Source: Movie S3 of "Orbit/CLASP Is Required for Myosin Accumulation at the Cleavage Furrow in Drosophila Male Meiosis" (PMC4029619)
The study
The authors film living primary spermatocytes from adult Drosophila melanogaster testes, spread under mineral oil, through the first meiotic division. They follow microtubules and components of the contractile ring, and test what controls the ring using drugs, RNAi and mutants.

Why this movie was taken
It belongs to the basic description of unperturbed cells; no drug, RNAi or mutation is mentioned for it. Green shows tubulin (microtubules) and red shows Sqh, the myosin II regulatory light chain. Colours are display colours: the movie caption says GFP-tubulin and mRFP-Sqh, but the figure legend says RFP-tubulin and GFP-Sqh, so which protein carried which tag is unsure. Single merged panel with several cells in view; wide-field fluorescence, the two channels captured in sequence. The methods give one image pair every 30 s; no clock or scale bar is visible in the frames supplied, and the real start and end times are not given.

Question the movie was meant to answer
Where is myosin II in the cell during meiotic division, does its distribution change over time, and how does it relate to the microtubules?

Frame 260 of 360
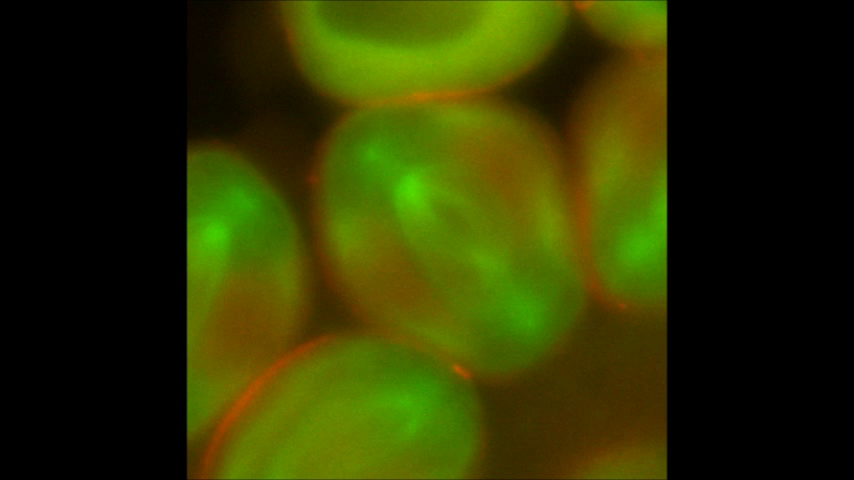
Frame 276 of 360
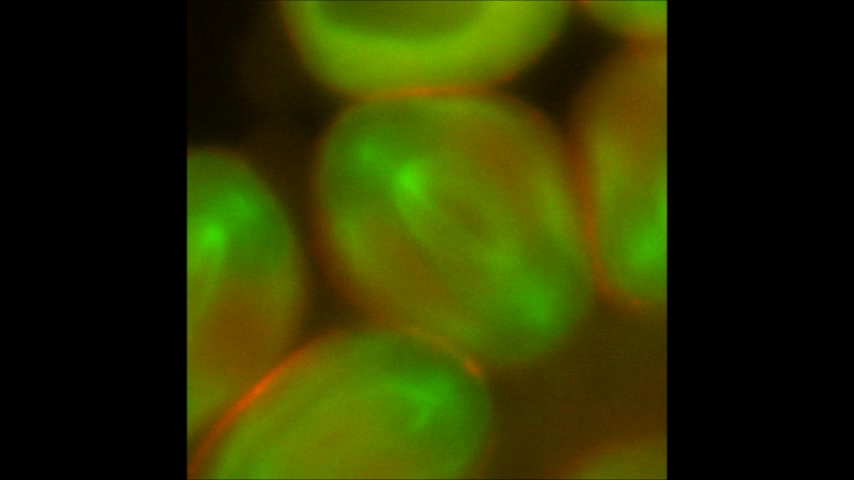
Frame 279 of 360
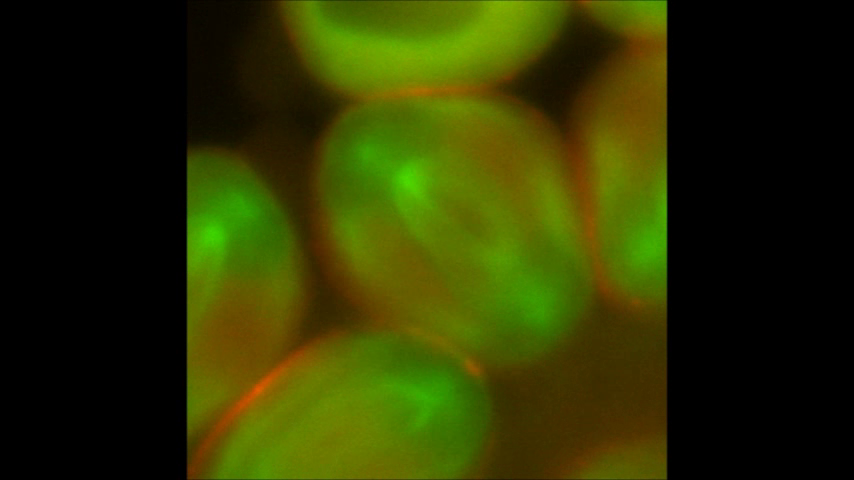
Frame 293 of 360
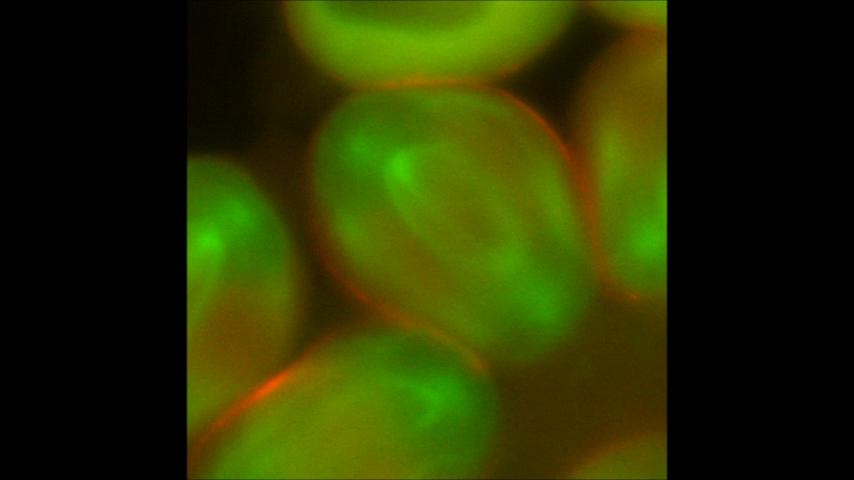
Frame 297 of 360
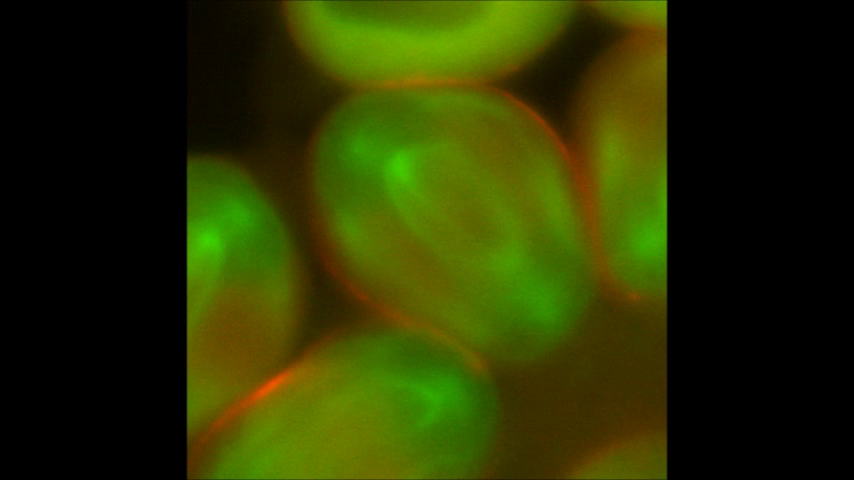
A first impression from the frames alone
Tubulin fills the equatorial flanks before paired cortical Sqh lines appear, with no central bundle at furrow onset. Seen: at 260 tubulin is weak beside the spindle equator. At 276 it starts to fill that zone while cortical Sqh is only a blurred rim. Sqh lines both flanks at 293, compacts at 310 and sits in notches at 327, with fibres just inside and no compact central bundle. Established knowledge: peripheral astral microtubules are proposed to specify the furrow in these cells (PMC8870657). The lead is only one image pair in one cell, and the channels were captured in sequence.

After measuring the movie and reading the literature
Microtubules reach cell edge before myosin gathers
In one of two scorable dividing fly sperm-precursor cells, tubulin beside the spindle rises one image before a myosin line appears at the equator, clearly on only one of its two sides, and the source paper already reports this order.

The claim needs finer sampling, optical sections and many cells. This movie has none, and the one extra test available, a second cell, came out against it. Tubulin leads cortical Sqh in 1 of 2 scorable cells, with a clear absolute rise on 1 of 2 flanks.

When a fly spermatocyte divides, microtubules from the two poles spread around the spindle and myosin II gathers at the equator to pinch the cell. The first reader saw tubulin reach the flanks before paired myosin lines formed, without a central bundle.

The movie holds 21 distinct images, each repeated about 17 frames, so the claim rests on five. In the central cell, lower-left flank tubulin relative to the core steps from 0.67 to 0.81 at frame 276. The upper-right ratio rises gradually because the core dims; its absolute signal barely changes. Equatorial Sqh is near zero excess at 276, clear on the upper right and weak on the lower left at 293, strong at 310, and in notches at 327. A weak earlier rim is not excluded: the lower left had 0.18-0.26 excess before 258. On-axis tubulin is lowest at the equator, so no compact bundle is visible, though wide-field images could hide one. Tubulin patches were at the margins long before.

Cause is untested. Spindle elongation begins at the same image as the tubulin rise, and cytoplasmic Sqh loses its flank excess then too. In the bottom cell, tubulin and Sqh rise together at one position, and Sqh rises without a tubulin step at the other. In the Pebble RNAi cell flank tubulin is present from the start and Sqh comes later, but on the lower flank tubulin stays flat. The other four movies opened cannot score the order.

The source paper reports this order from this movie: peripheral microtubules contact the equatorial cortex and myosin foci follow within 5 min, shown in Fig. 1C. Colchicine blocks focusing but not initial cortical loading. The paper adds that weak cortical myosin precedes contact. If Fig. 1C is the same cell, images are about 5 min apart (inference), too coarse to time the lead. A review covers the same microtubules, and plus-tip contact is known to gather myosin light chain in other Drosophila cells.

Conclusion: a coarse order seen in one cell, not repeated in its neighbour, already published; nothing new is established.

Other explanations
Not mutually exclusive with the best explanation or each other.

1. Common anaphase cue (about 45%): at anaphase onset the cell lengthens and both channels even out, and cortical Sqh follows on its own schedule. For: spindle length, tubulin and cytoplasmic Sqh all shift at 276; the paper calls initial cortical recruitment microtubule-independent. Against: colchicine blocks focusing.

2. Sampling (about 45% that the lead is not a real lag): one coarse image step, channels in sequence. For: one interval, one clear flank; in the bottom cell tubulin and Sqh rise together at position 1 and Sqh rises alone at position 2. Against: the delay within an image pair is presumably much shorter than the interval (inference).

3. Bleed-through, bleaching or focus (about 10%). Mean tubulin falls slowly, 94.9 to 87.8 from 241 to 310, while the lower-left flank rises; Sqh bleed-through would lower flank tubulin, since flank Sqh falls then. A focus change is not excluded.

4. Sqh first, at low level (about 35%): the paper says cortical Sqh precedes contact. A weak lower-left rim and shoulder rims before 276, and a thin broad rim in the bottom cell at 241, fit this.

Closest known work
Nearest: PMC4029619 (source, opened): same movie, same order. It also claims a weak, microtubule-independent Sqh step before contact, which limits 'tubulin before Sqh' to the concentrated band.

PMC8870657 (review, passages read): peripheral astral microtubules contact the cortex in anaphase and bundle to promote the furrow; peripheral and interior sets coalesce when ingression begins. Same biology, including late merging of the central spindle; no Sqh timing for this cell.

PMC6398982 (passages read): in Drosophila cells, plus-tip contact recruits Pebble/ECT2, activates RhoA within seconds, and myosin light chain accumulates if contact persists for minutes. Same order, far better time resolution, different cell type.

Left as new: nothing established. Only the coincidence of elongation, tubulin evening and cytoplasmic Sqh evening in one cell was not met in what I read.

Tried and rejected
Region size, core width and axial offset (60 combinations): lower-left step holds, upper-right uncertain. Equator-specific filling: lower-left equator/shoulder 0.67 (258), 0.79, 0.83; upper-right stays 0.82-0.91 throughout, so equator specificity fails there. Bleaching and saturation: slow decline, no saturation in frames 258-310. Bottom cell at two positions: no lead; the cell is cut by the frame and its poles were not both visible. S5 profiles: the upper-flank region failed in the first three sampled frames (edge at its limit), edges jumped on the lower flank, and numeric Sqh onset (160-170) lags the rim seen by eye at 141; used qualitatively only. Fig. 1C matched by eye, not by correlation. Orbit mutant: one movie by eye; the paper says the abnormal pattern was in 3 of 8 cells, so it is a weak negative control.

